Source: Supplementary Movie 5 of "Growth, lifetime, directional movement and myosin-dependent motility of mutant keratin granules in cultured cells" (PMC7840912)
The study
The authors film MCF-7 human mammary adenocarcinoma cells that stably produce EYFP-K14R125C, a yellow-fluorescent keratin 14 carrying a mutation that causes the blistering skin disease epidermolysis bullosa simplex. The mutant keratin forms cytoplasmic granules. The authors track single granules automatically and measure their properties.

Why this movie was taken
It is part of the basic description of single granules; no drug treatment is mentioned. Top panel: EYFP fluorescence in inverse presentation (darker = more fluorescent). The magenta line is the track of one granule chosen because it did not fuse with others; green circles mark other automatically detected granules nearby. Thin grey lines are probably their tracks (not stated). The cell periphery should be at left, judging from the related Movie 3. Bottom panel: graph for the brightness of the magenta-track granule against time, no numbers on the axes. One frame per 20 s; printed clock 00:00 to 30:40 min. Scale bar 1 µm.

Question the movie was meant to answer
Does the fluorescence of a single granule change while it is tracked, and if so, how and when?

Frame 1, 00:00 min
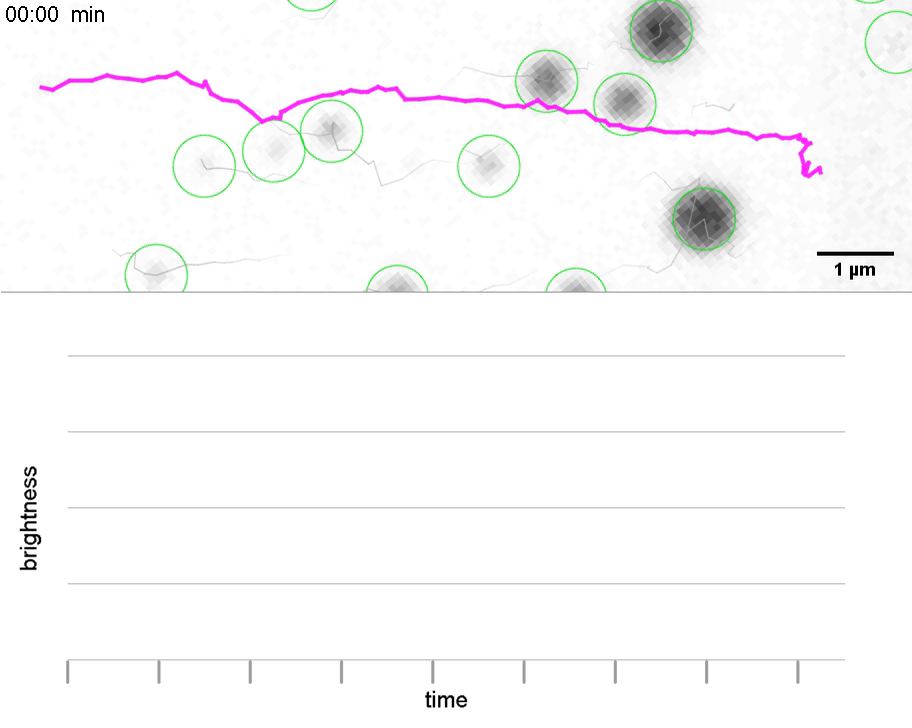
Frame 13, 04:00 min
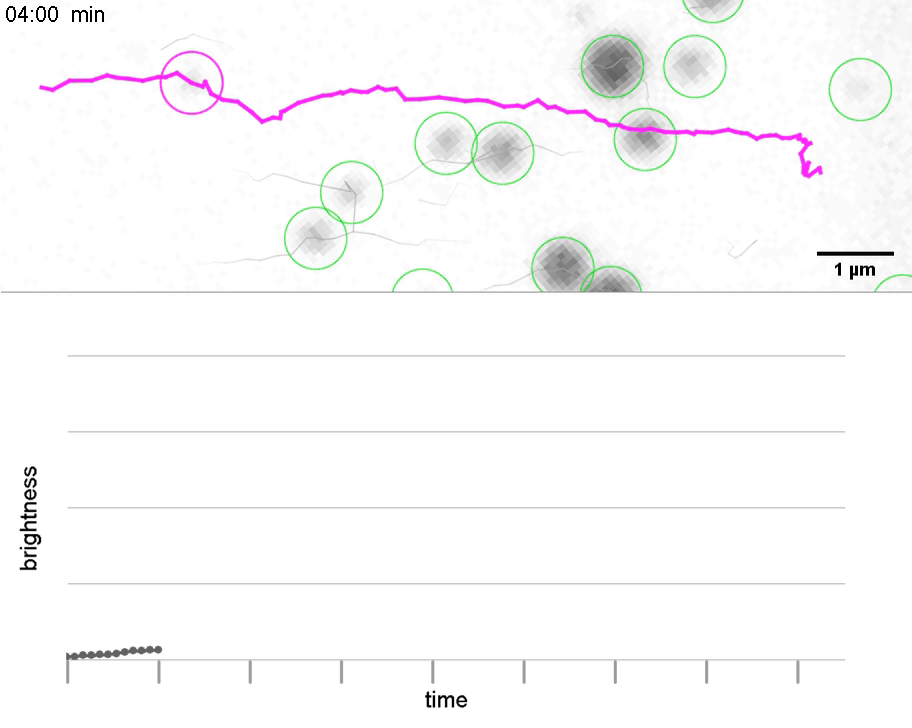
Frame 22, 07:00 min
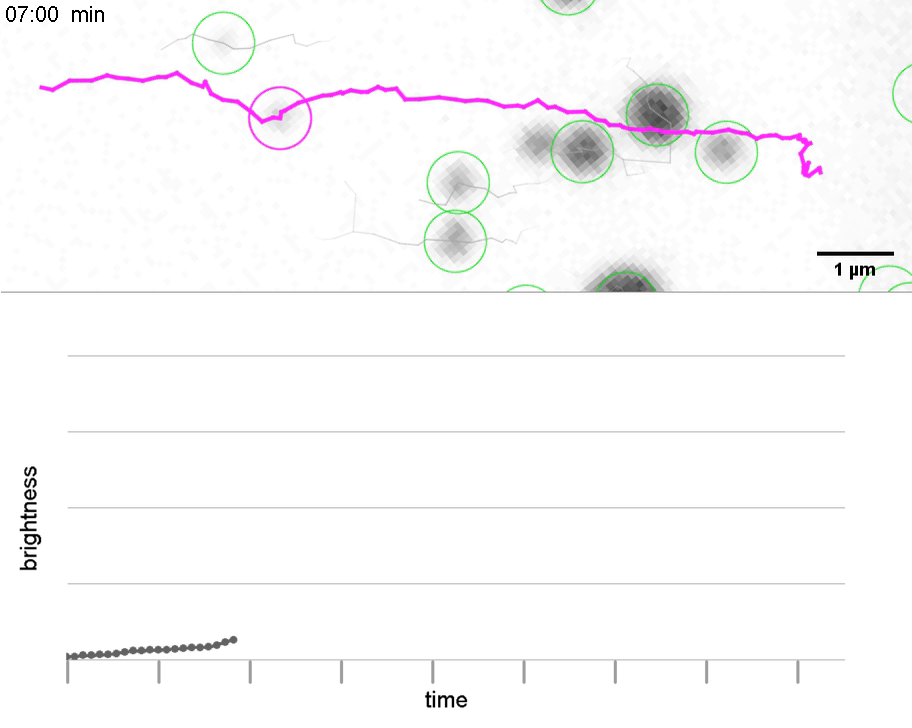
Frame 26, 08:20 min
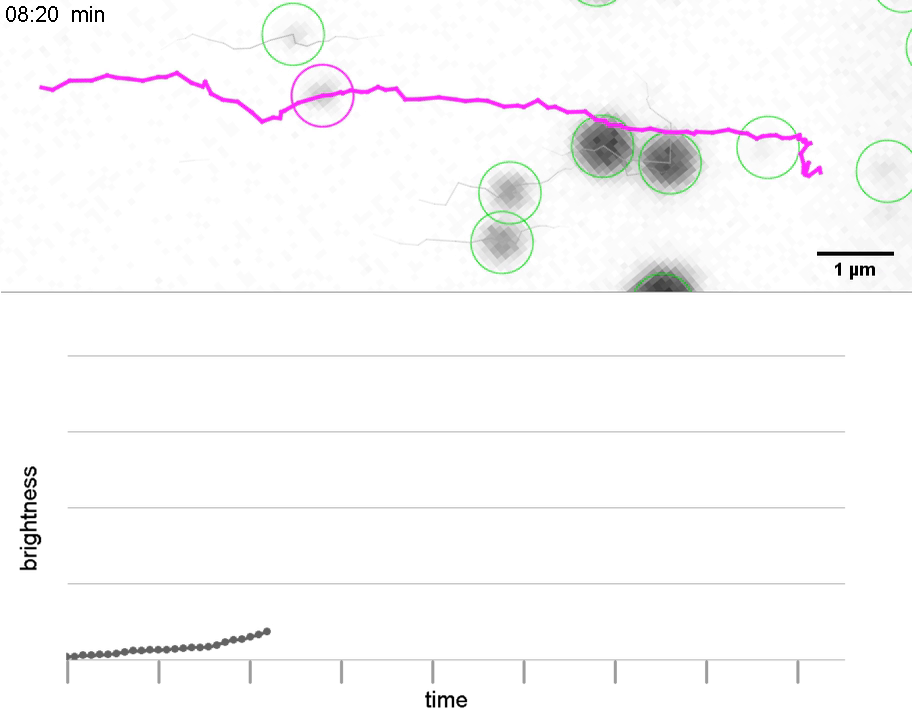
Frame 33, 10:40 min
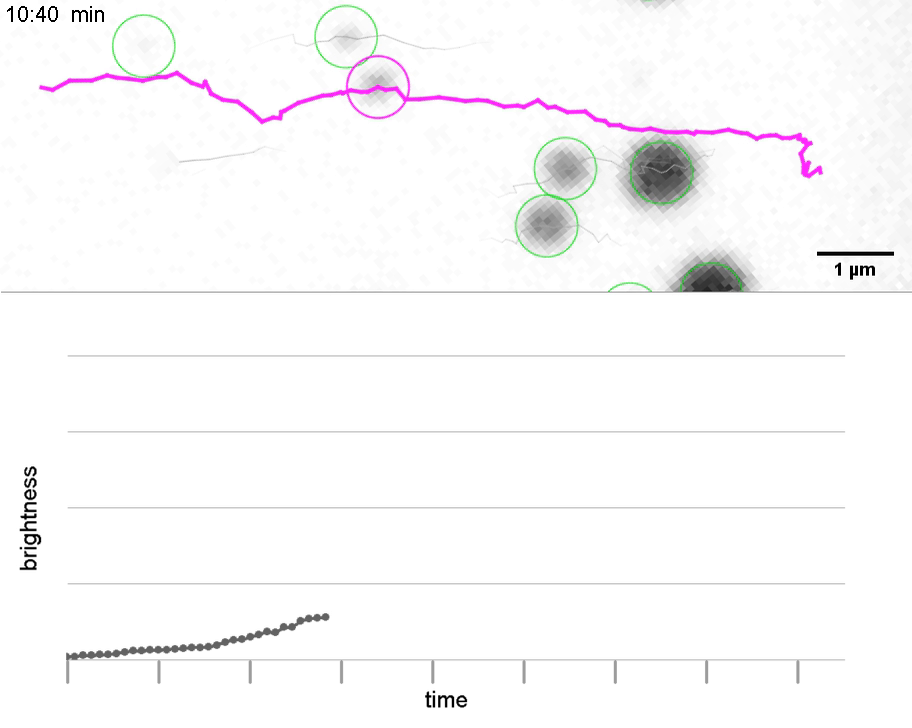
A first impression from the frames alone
Granules with different loads and histories all finish dissolving in one narrow inner band. Seen: at least six granules fade out within roughly 0.8 µm of each other along the inward axis (my reading from the sheets). They are the first heavy granule (by about 04:00), a modestly loaded one (after 08:20), one at the inner field edge (about 16:40), a multiply fused heavy one (17:20), the large one ahead of the followed granule (23:40) and the followed granule (30:20-30:40). Fading starts at more scattered positions than it ends. In the sampled frames no dense granule lies inward of this band, only very faint ones. The end points also seem to creep inward over the movie. Inference: a position-dependent disassembly activity or an end of the transport zone limits how far condensed keratin can go, more than peak load or fusion history does. Counter-evidence: the heavy granule at the opposite field edge reaches about the same depth and stays dense to the end, so position is not sufficient, or the boundary is curved. The notes treat the losses one by one and do not compare their end points.

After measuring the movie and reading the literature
Keratin granules dissolve at one inner boundary
In one well-measured cell, mutant keratin granules of very different load, age and fusion history dissolve in one narrow inner ring; the authors already describe and plot this ring, which here also moves slowly inward.

The central point is already published, and two details of the first reader's claim failed. Mutant keratin granules are born near the cell edge, ride inward, grow and dissolve. The reader saw in Movie 5 that granules of different load and history finish in nearly the same place, and proposed that position sets the end more than load or fusion.

In Movie 5 the pattern is looser than stated: of seven fade-outs examined, four could be followed to 20% of peak, and ends span about 1.5 µm, not 0.8. One lies on the field border. No dense area lay beyond 10.65 µm in the first 69 frames, but a heavy granule later did.

Movie 1, one whole cell filmed for an hour, allows a test. In 459 dissolving tracks, corrected for ring shape and time, ends have an SD of 0.78 µm against 2.21 for starts. For 305 complete tracks the observed 0.84 µm compares with 3.20 if travel distances are shuffled, 2.74 if ages are shuffled and 1.82 if all granules had the same lifetime; 282 of 305 end within 1.5 µm of the ring. So position in the belt predicts the end better than age does, in this cell.

Results against strict independence: heavier granules end about 0.5 µm further in per e-fold of load (rho -0.30), and granules with fusions end 0.1-0.25 µm further in than those without (rho -0.17). Fading starts as tightly as it ends (0.85 vs 0.78 µm). Load is clipped by the display and fusion is a proxy.

The ring is not fixed to the dish: ends move inward at 2.3 µm/h, in 8 of 8 sectors, while mean belt width stays 6.0-6.5 µm. Contraction of the cell would explain this, and sector shifts of the two fronts correlate only weakly (0.29). In Movie 7 after blebbistatin the inner edge moved outward by about 2 µm and the belt narrowed, which fits cell relaxation but also slower travel with unchanged lifetime; it speaks against a boundary at constant depth.

Seen: convergence of end points, in one cell, and a sharp inner edge in three of three wide recordings. Untested: the cause, including local disassembly activity, end of actin transport, or loss from the imaged planes in thicker cytoplasm.

The source paper states the transition zone about 10 µm from the boundary, restates it and plots it in Fig. 3C and 4D; Fig. 2E shows fusing tracks converging. Nearest other paper opened: PMC7177522, a model of K14 R125P particles disassembling on their way in. What is left is modest, from one cell.

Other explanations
1. Fixed lifetime or clock with steady inward transport (15% as main cause). Against: all three nulls give wider end spreads than seen; the paper reports 18.5 min for solo and 25.8 min for fused granules. For: in Movie 7 after blebbistatin the 5th-percentile radius of dense granules moved outward from 28.3-28.7 to 30.6 µm while the outer faint front (90%) shifted from 36.5 to at most 37.2 and back to 36.7; mean belt width fell from 6.86 to 5.78 µm. Slower travel with unchanged lifetime would do this; so would relaxation of the cell, which the authors describe for Movies 9 and 10. This result counts against a boundary held at constant depth.
2. A size threshold for dissolution (5%). Against: peak loads span 26-293 (more than tenfold) with end shifts of about 0.5 µm per e-fold.
3. Focus loss where the cell thickens (10%). For: the zone is where the cell becomes thicker, and Movie 1 projects 5 planes 'covering most' of the signal. Not directly excluded; no z-stack is available.
4. Exit from the field in Movie 5: real for the lower-edge granule, cannot explain the ring in Movie 1.
5. Boundary fixed to the dish (5%). Against: inward creep in 8 of 8 sectors. The inner network shifted by about 0.8 µm in one direction, which can distort single sectors but not give all-round inward movement.
The percentages for rivals are main-cause judgements and may overlap.

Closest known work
- PMC7840912 (source, opened): same zone, same distance scale, plotted for the whole cell. Left over: the weak dependence on load and fusion, the spread in µm and the creep, from one cell.
- PMC7177522 (opened, passages): nearest other paper. K14 R125P model and movies; particles stay near the membrane and disassemble as they move toward the nucleus. Differs: stationary distributions, no single-granule end points.
- PMC4805305 (opened, passages): normal keratin forms at the periphery and is disassembled mainly around the nucleus. Same principle; filaments, not granules, and a more central zone.
- Werner et al. 2004 (actin and mutant keratin transport): cited in a check, not opened.

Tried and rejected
- The 0.8 µm span in Movie 5: measured ends span about 1.5 µm, one at the field border.
- Onset more scattered than end: nearly equal SDs in Movie 1.
- No load effect: the first fit gave slope 0.03, hiding a real shift; with load >60 and time correction rho is -0.30.
- Re-following three Movie 5 granules from their peaks stopped after 3-6 frames (the fused heavy one, the one ahead of the followed granule, and one at the upper edge). For the first two I used a check and the sheet; the upper-edge one, and another ending at x 8.05 on that edge, were left out as likely field exits.
- Repeated frames in Movie 1: none, minimum frame difference 2.98.
- Not run: z-position or thickness test, a kinase or phosphatase test, end points in Movies 7 and 10, and distance from the true cell edge, which is not visible in Movie 1.

